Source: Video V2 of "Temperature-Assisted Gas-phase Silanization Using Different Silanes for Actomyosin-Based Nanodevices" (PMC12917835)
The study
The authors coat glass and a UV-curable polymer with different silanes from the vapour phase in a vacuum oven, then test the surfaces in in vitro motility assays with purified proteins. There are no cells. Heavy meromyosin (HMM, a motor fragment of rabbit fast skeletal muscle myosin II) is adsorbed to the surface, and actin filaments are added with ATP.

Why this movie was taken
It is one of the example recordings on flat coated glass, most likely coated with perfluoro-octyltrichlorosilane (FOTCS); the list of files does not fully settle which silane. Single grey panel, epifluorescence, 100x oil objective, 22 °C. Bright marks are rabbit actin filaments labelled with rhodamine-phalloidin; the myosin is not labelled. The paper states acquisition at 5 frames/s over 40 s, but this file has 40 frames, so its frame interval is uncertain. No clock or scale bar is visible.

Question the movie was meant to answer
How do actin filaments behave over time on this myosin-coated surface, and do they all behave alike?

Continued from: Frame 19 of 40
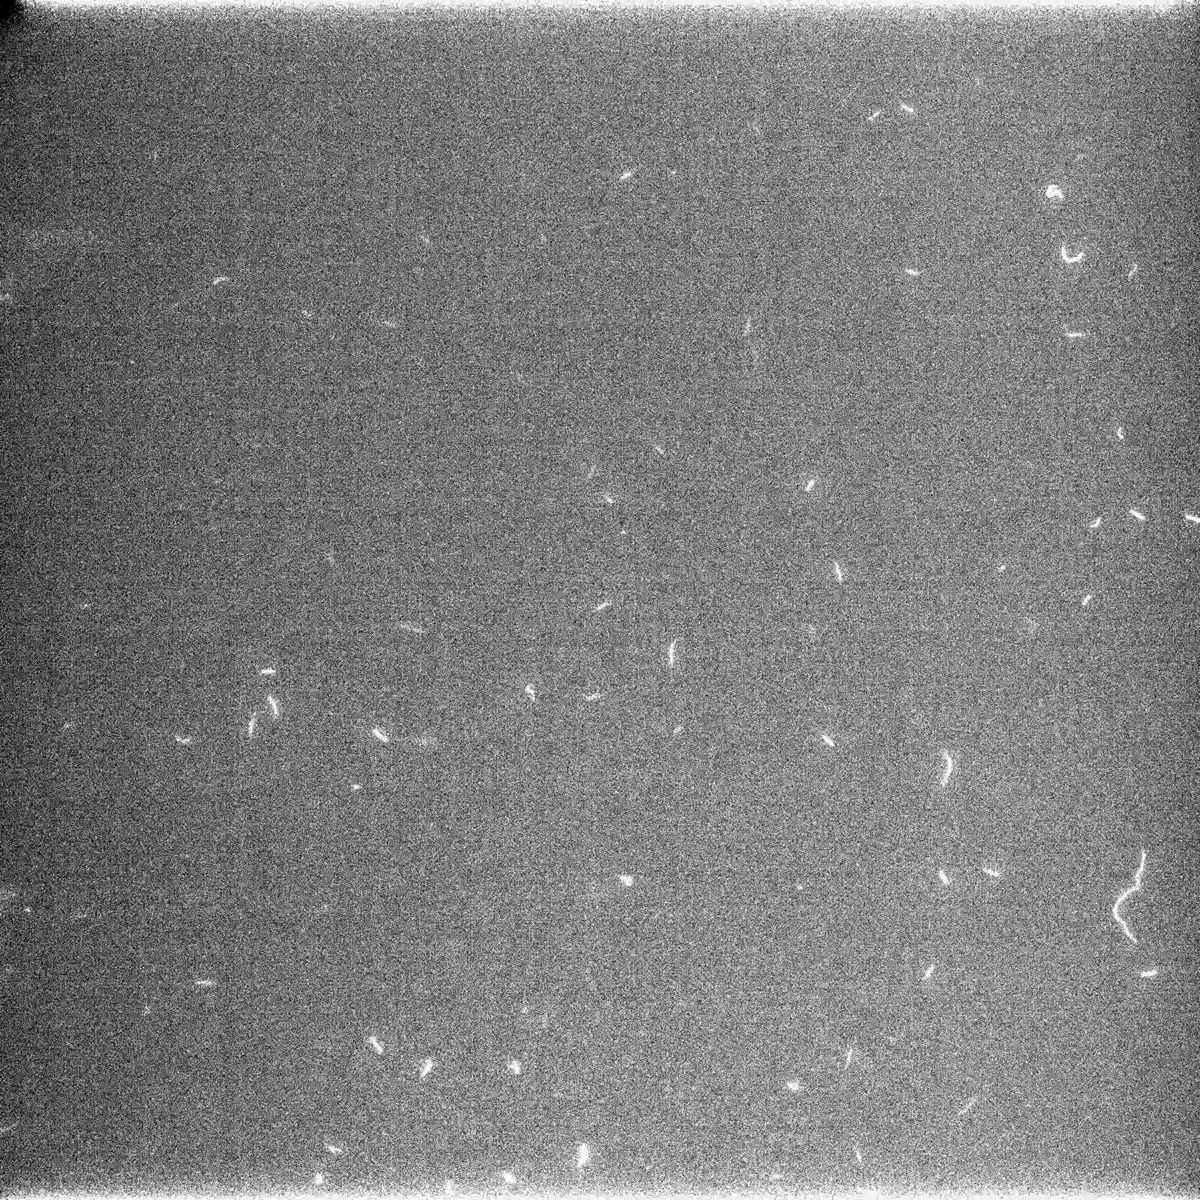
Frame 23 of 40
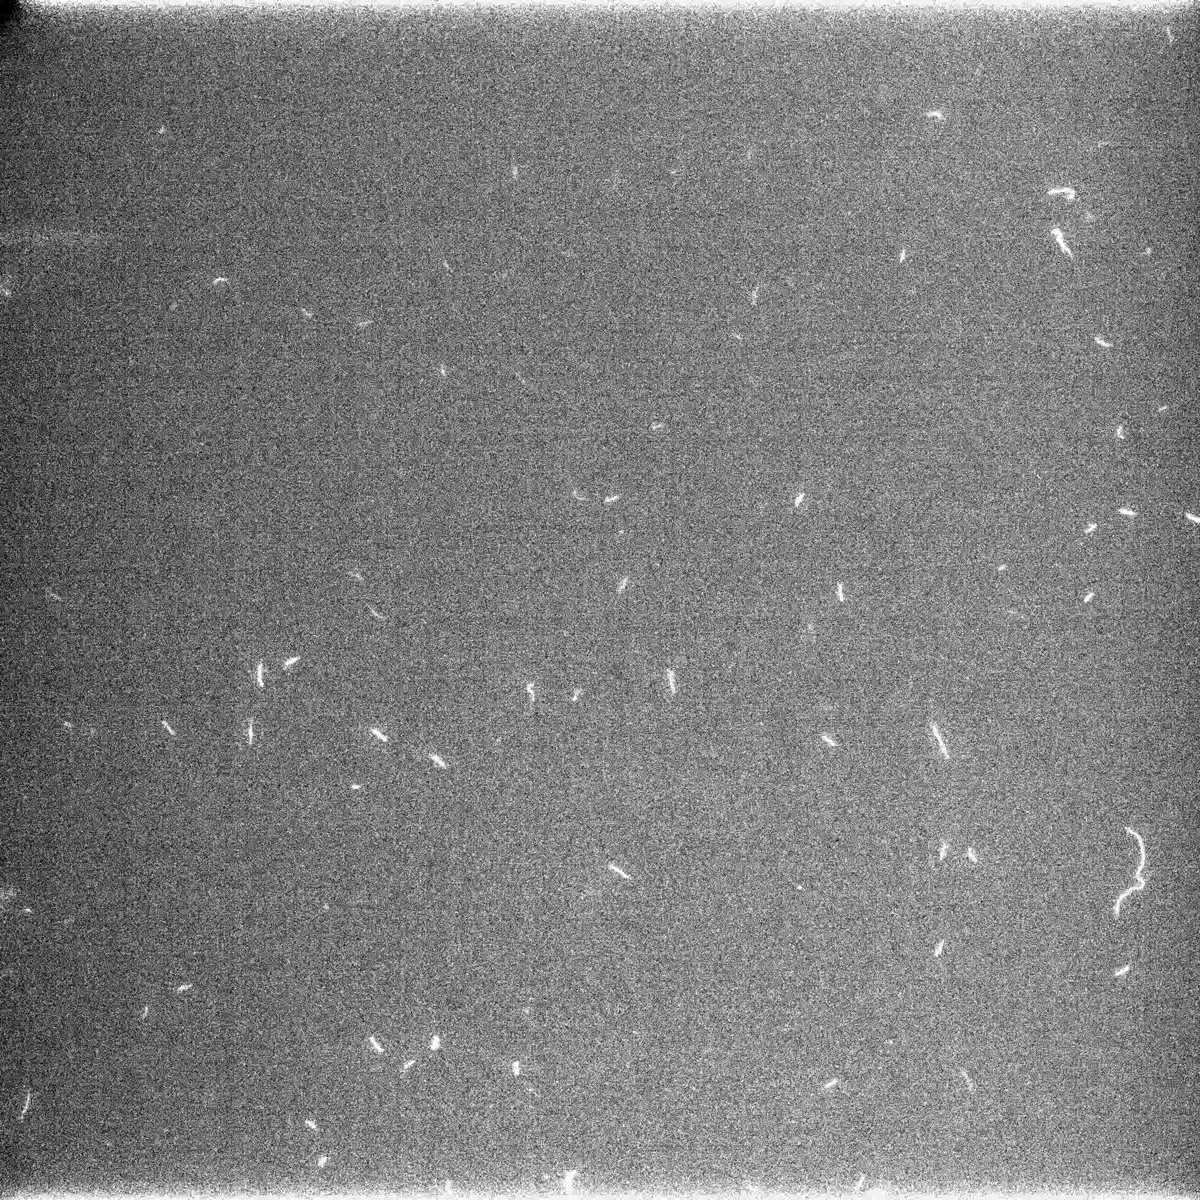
The HMM layer has freed its recently buckled filament, so that hold was temporary. The U below the hooked filament opens to a hook and then straightens as one end advances and the rest draws out of the bend. Probably the front's holding contact let go and working heads pulled the slack along the new heading. It covers less ground than the free sliders, so some drag may remain. The hooked filament only partly unfolds from its tangle and stays put, implying a more durable anchor.

The long right-edge filament curls its tip round while its rear clears the oldest bend, and the central slider straightens, both without obvious slowing.

A smear beside a fixed filament at left sharpens within one frame, then slides at about the usual pace, as a landing filament quickly engaged by free heads would. Near the top, one of two neighbouring short filaments fades away, probably detaching, while the other slides on. Several others remain fixed.

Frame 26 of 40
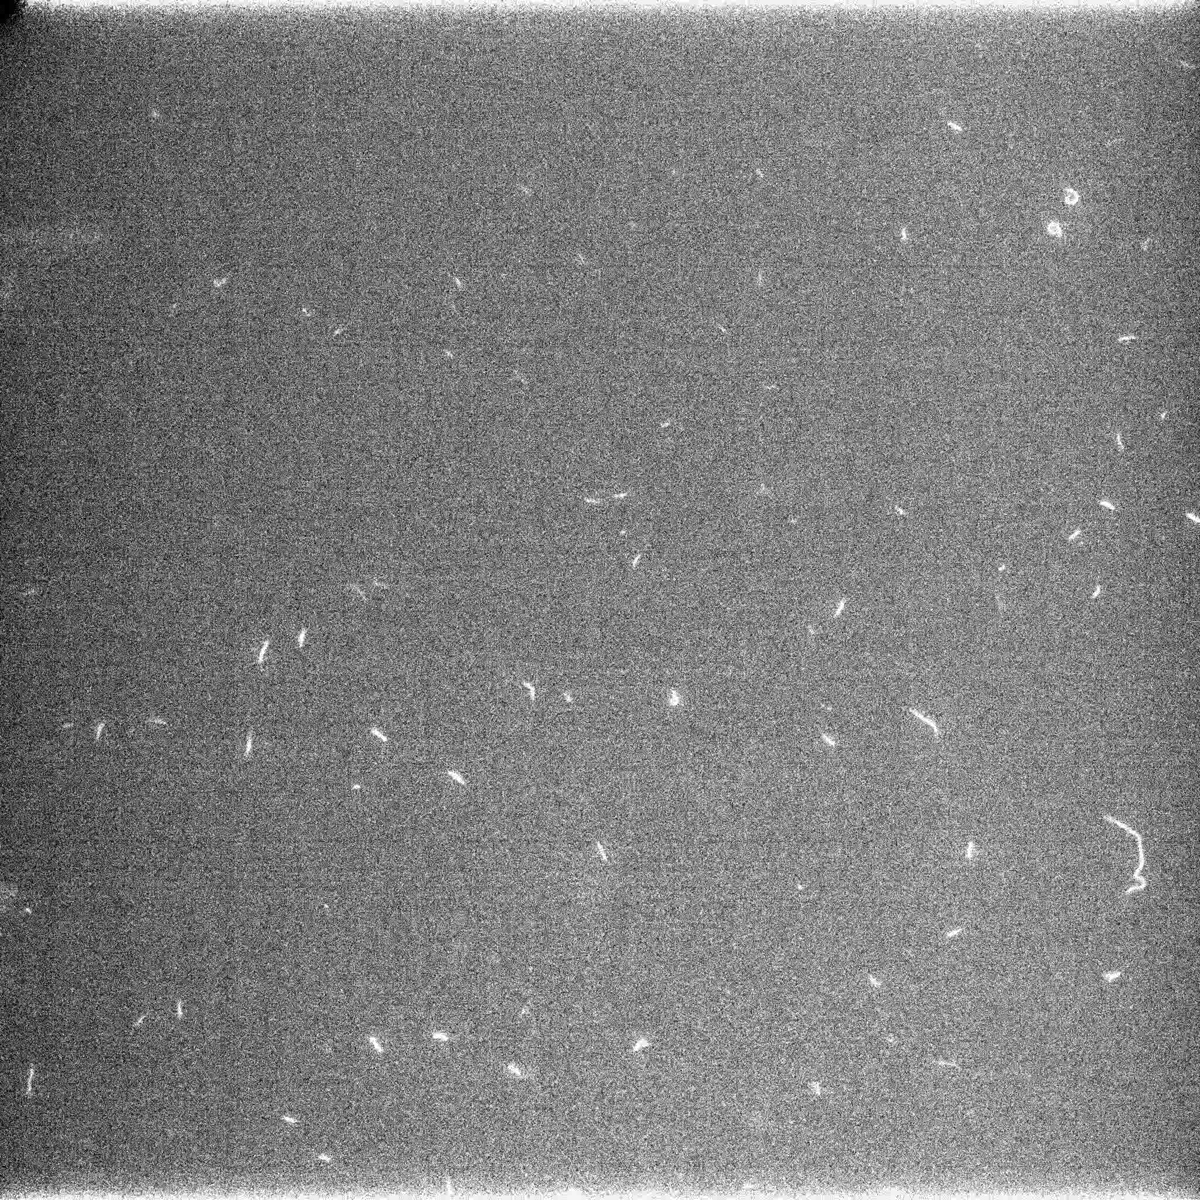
The HMM layer stalls the recently freed filament again, so its release did not bring lasting sliding. Below the hooked filament, its leading tip stops almost where it was while the rear keeps coming, curling it into a compact ring. Heads behind the tip probably still push against a new or incompletely released contact. The hooked filament also winds into a tight ring without leaving its spot. A short slider near the centre of the field slows, then bunches up at its front, perhaps a third stalled tip.

Elsewhere the motors keep working: the long right-edge filament straightens its leading part as its rear feeds through a bend, and the central slider turns while covering a similar distance.

The formerly pivoting neighbour of one short filament at lower right disappears, probably by detaching. A short slider above the central one fades to a faint smear, so it has loosened its hold, though whether it has left the surface for good is not clear. A smear at lower centre sharpens into a filament but at first hardly moves, so landing does not guarantee immediate propulsion.

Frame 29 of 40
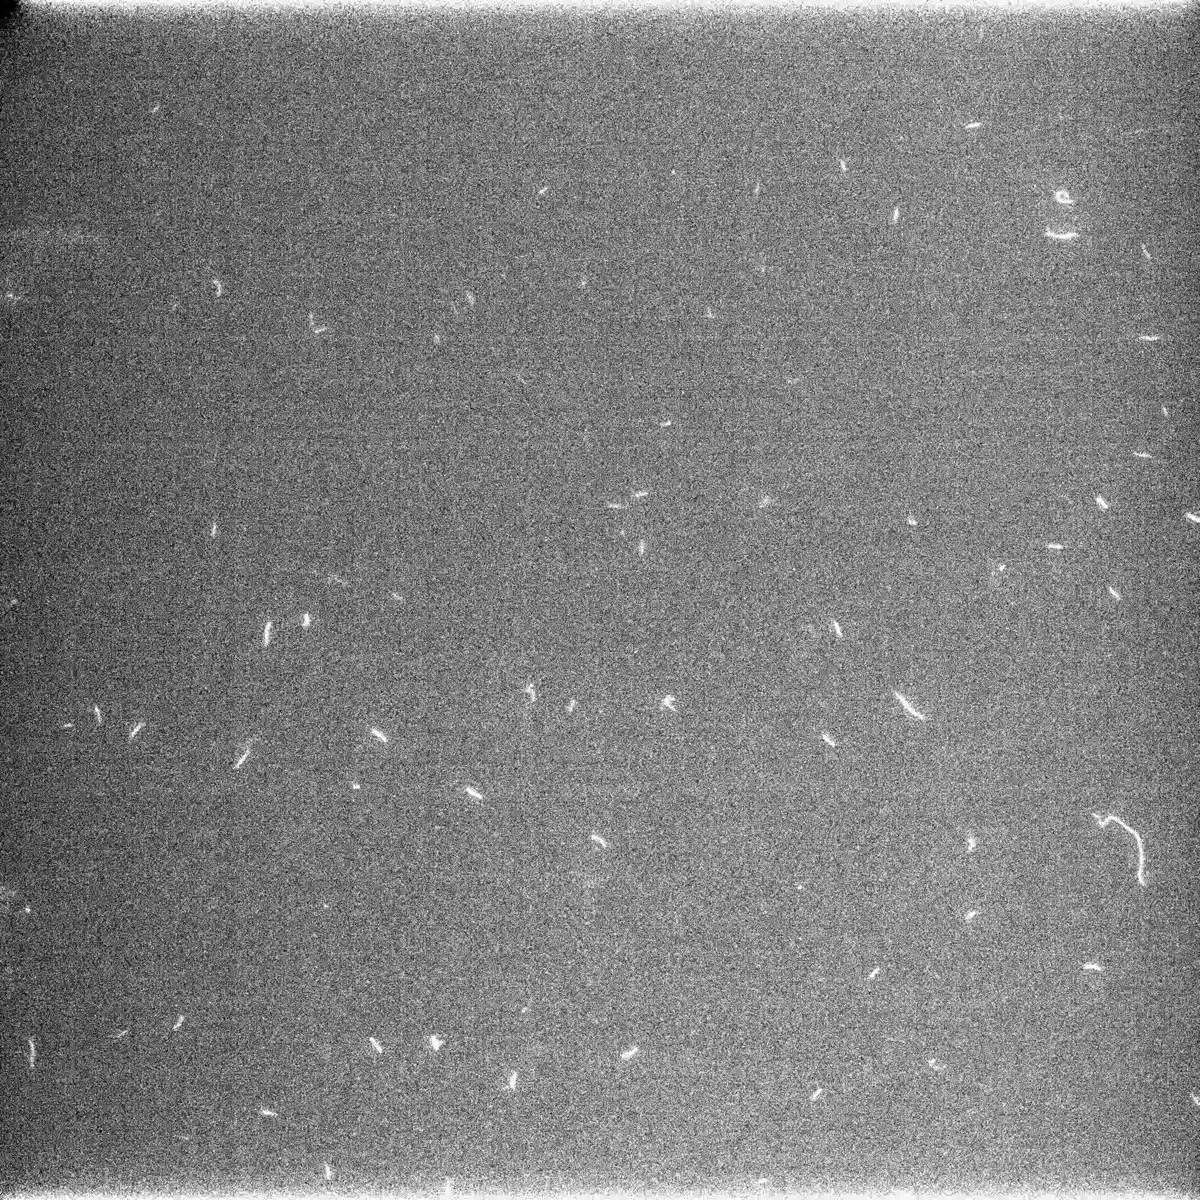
The HMM layer now stalls its best runner: the long right-edge filament's tip slows, then almost stops, while its rear keeps feeding forward and the front folds into a zigzag. So even a filament driven by many heads can be held by a contact near its tip. Heads behind probably compress the free length, which bends. Whether this is a real anchor or a brief snag is not yet clear.

Just below the hooked filament, the ring opens to a U and then a shallow arc while barely travelling, so its stall is intermittent rather than permanent. Probably stored bending relaxes, or heads pull out the slack, as a contact loosens. The hooked filament only loosens its ring into a coil with a short tail. The bunched short filament near the centre refolds in place, supporting a third pinned tip.

The central slider straightens and keeps sliding, so ATP is still driving motion. Above it, the faint smear sharpens into a filament within one frame and slides, either the slider that had faded and was recaptured or a fresh landing in its place. The filament that landed at lower centre starts to move, at about half the usual pace, so its engagement was delayed rather than absent. Two short filaments sharpen out of the background, one at left and one near the top, probably landings.

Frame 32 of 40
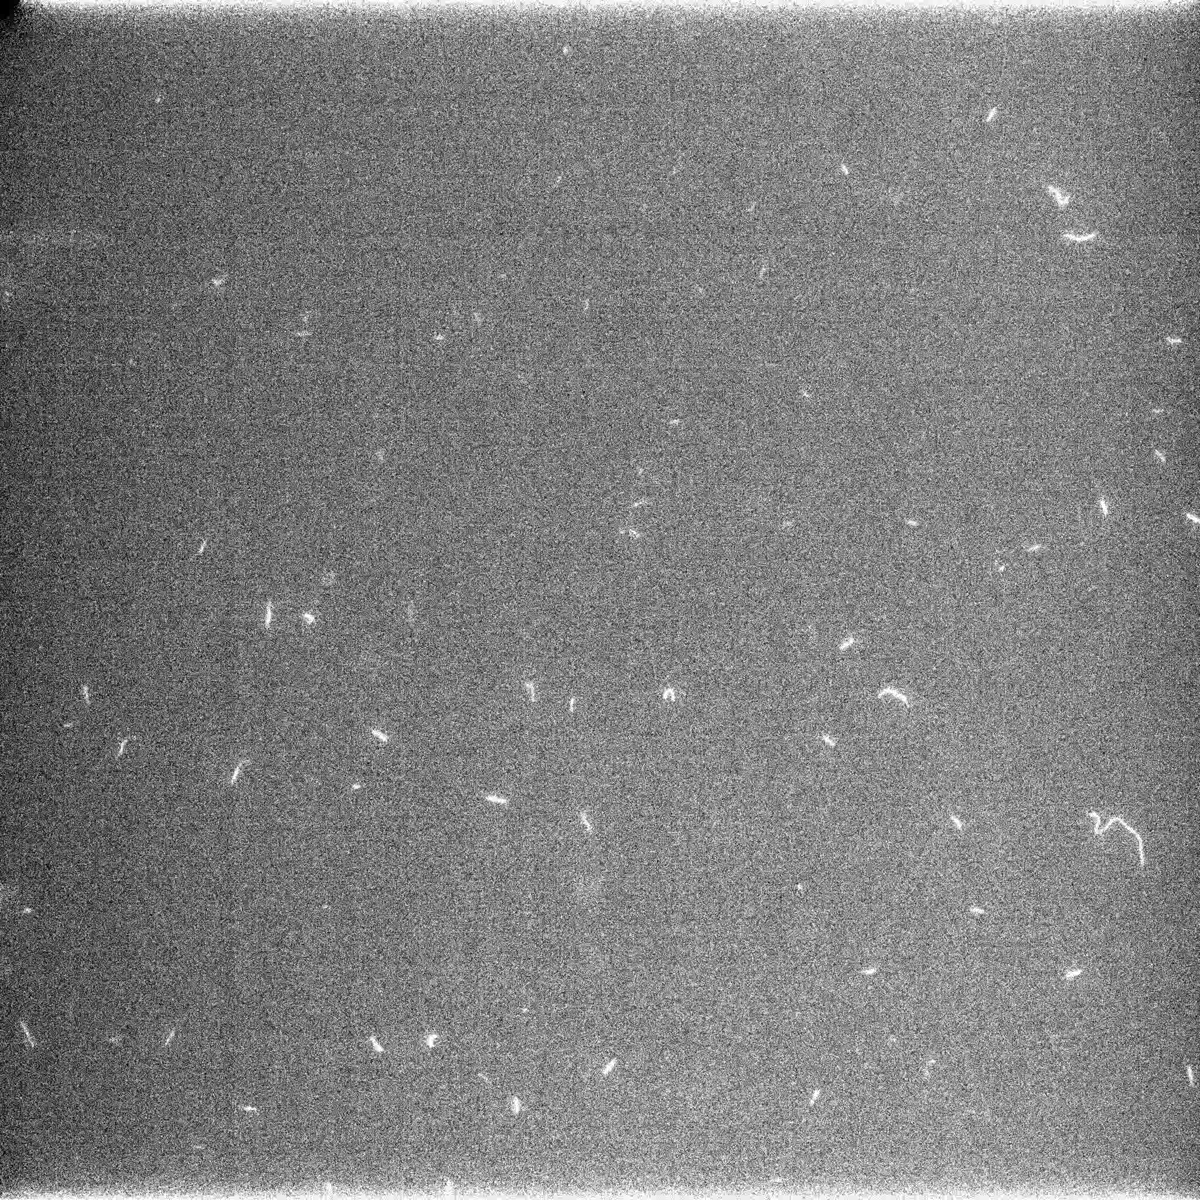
The HMM layer holds the long right-edge filament's tip through most of this interval and then begins to let it go. At first the tip hardly moves while the rear advances about as far as nearby sliders, and the front zigzag deepens. Heads along the body probably remain active, so the blockage is local and the actin bends to absorb the excess length. In the last step the tip edges forward past its stalled position. The contact has therefore lasted longer than a momentary snag, but it seems to be yielding.

Below the hooked filament, the arc now travels lengthwise at nearly the usual pace, so its hold has let go again. It heads back roughly the way it first came. Actin is polar and heads drive it one way, so its leading end was probably turned round while it was curled. The hooked filament unwinds in place, and the bunched short filament near the centre opens only to a small U.

The central slider's tip turns sharply and the body follows. Two short filaments at upper right fade or vanish and one farther down that side vanishes, probably detaching. A short slider at lower right dims, then sharpens on a new heading, as if nearly lost and recaptured by fresh heads.

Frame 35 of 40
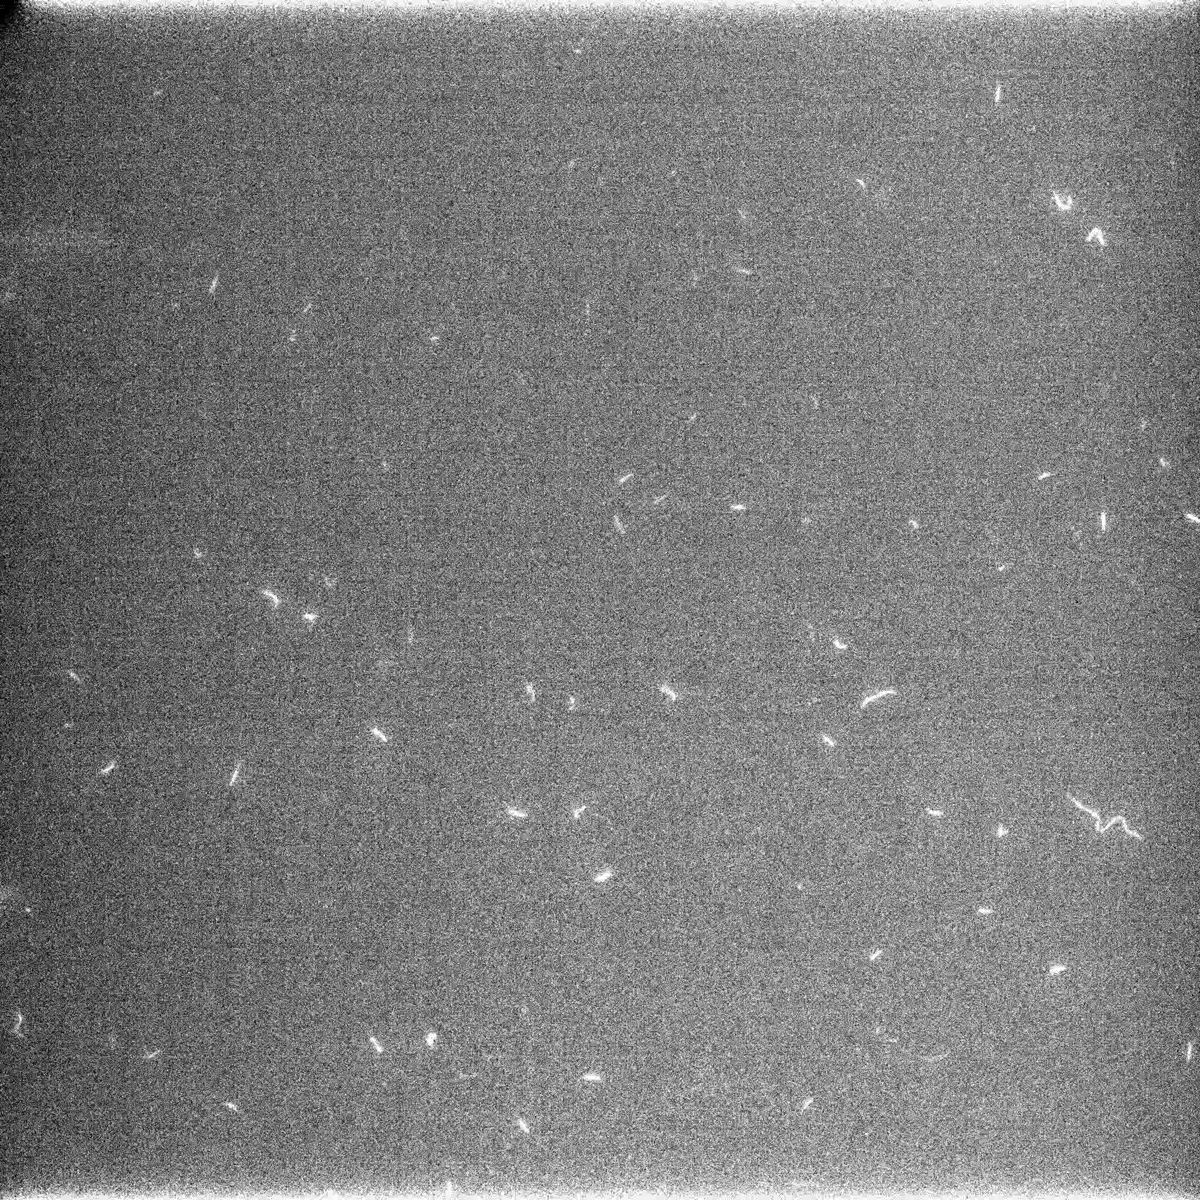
The HMM layer frees its longest filament completely, so that hold was reversible. From the start of this interval the right-edge filament's tip pushes out onto a straight heading at about the full sliding pace, while its rear feeds through the remaining zigzag. Probably the blocking contact let go and working heads drew the filament on. The zigzag stays nearly where it formed, so heads now hold the body to that bent path as they do for any turn. The bunched short filament near the centre also unfolds to a nearly straight rod, yet stays put, so relief of bending alone does not restore sliding.

Below the hooked filament, its neighbour does the opposite: it advances a little, then folds into an inverted V, as if its tip has stalled again. The hooked filament curls up in place.

Capture and loss continue. A smear below the central short filaments sharpens and then slides at about the usual pace, and another slider appears at upper right. A short filament near the lower right appears only briefly, probably because too few heads held it. The central slider straightens and keeps moving, so ATP still drives motion.

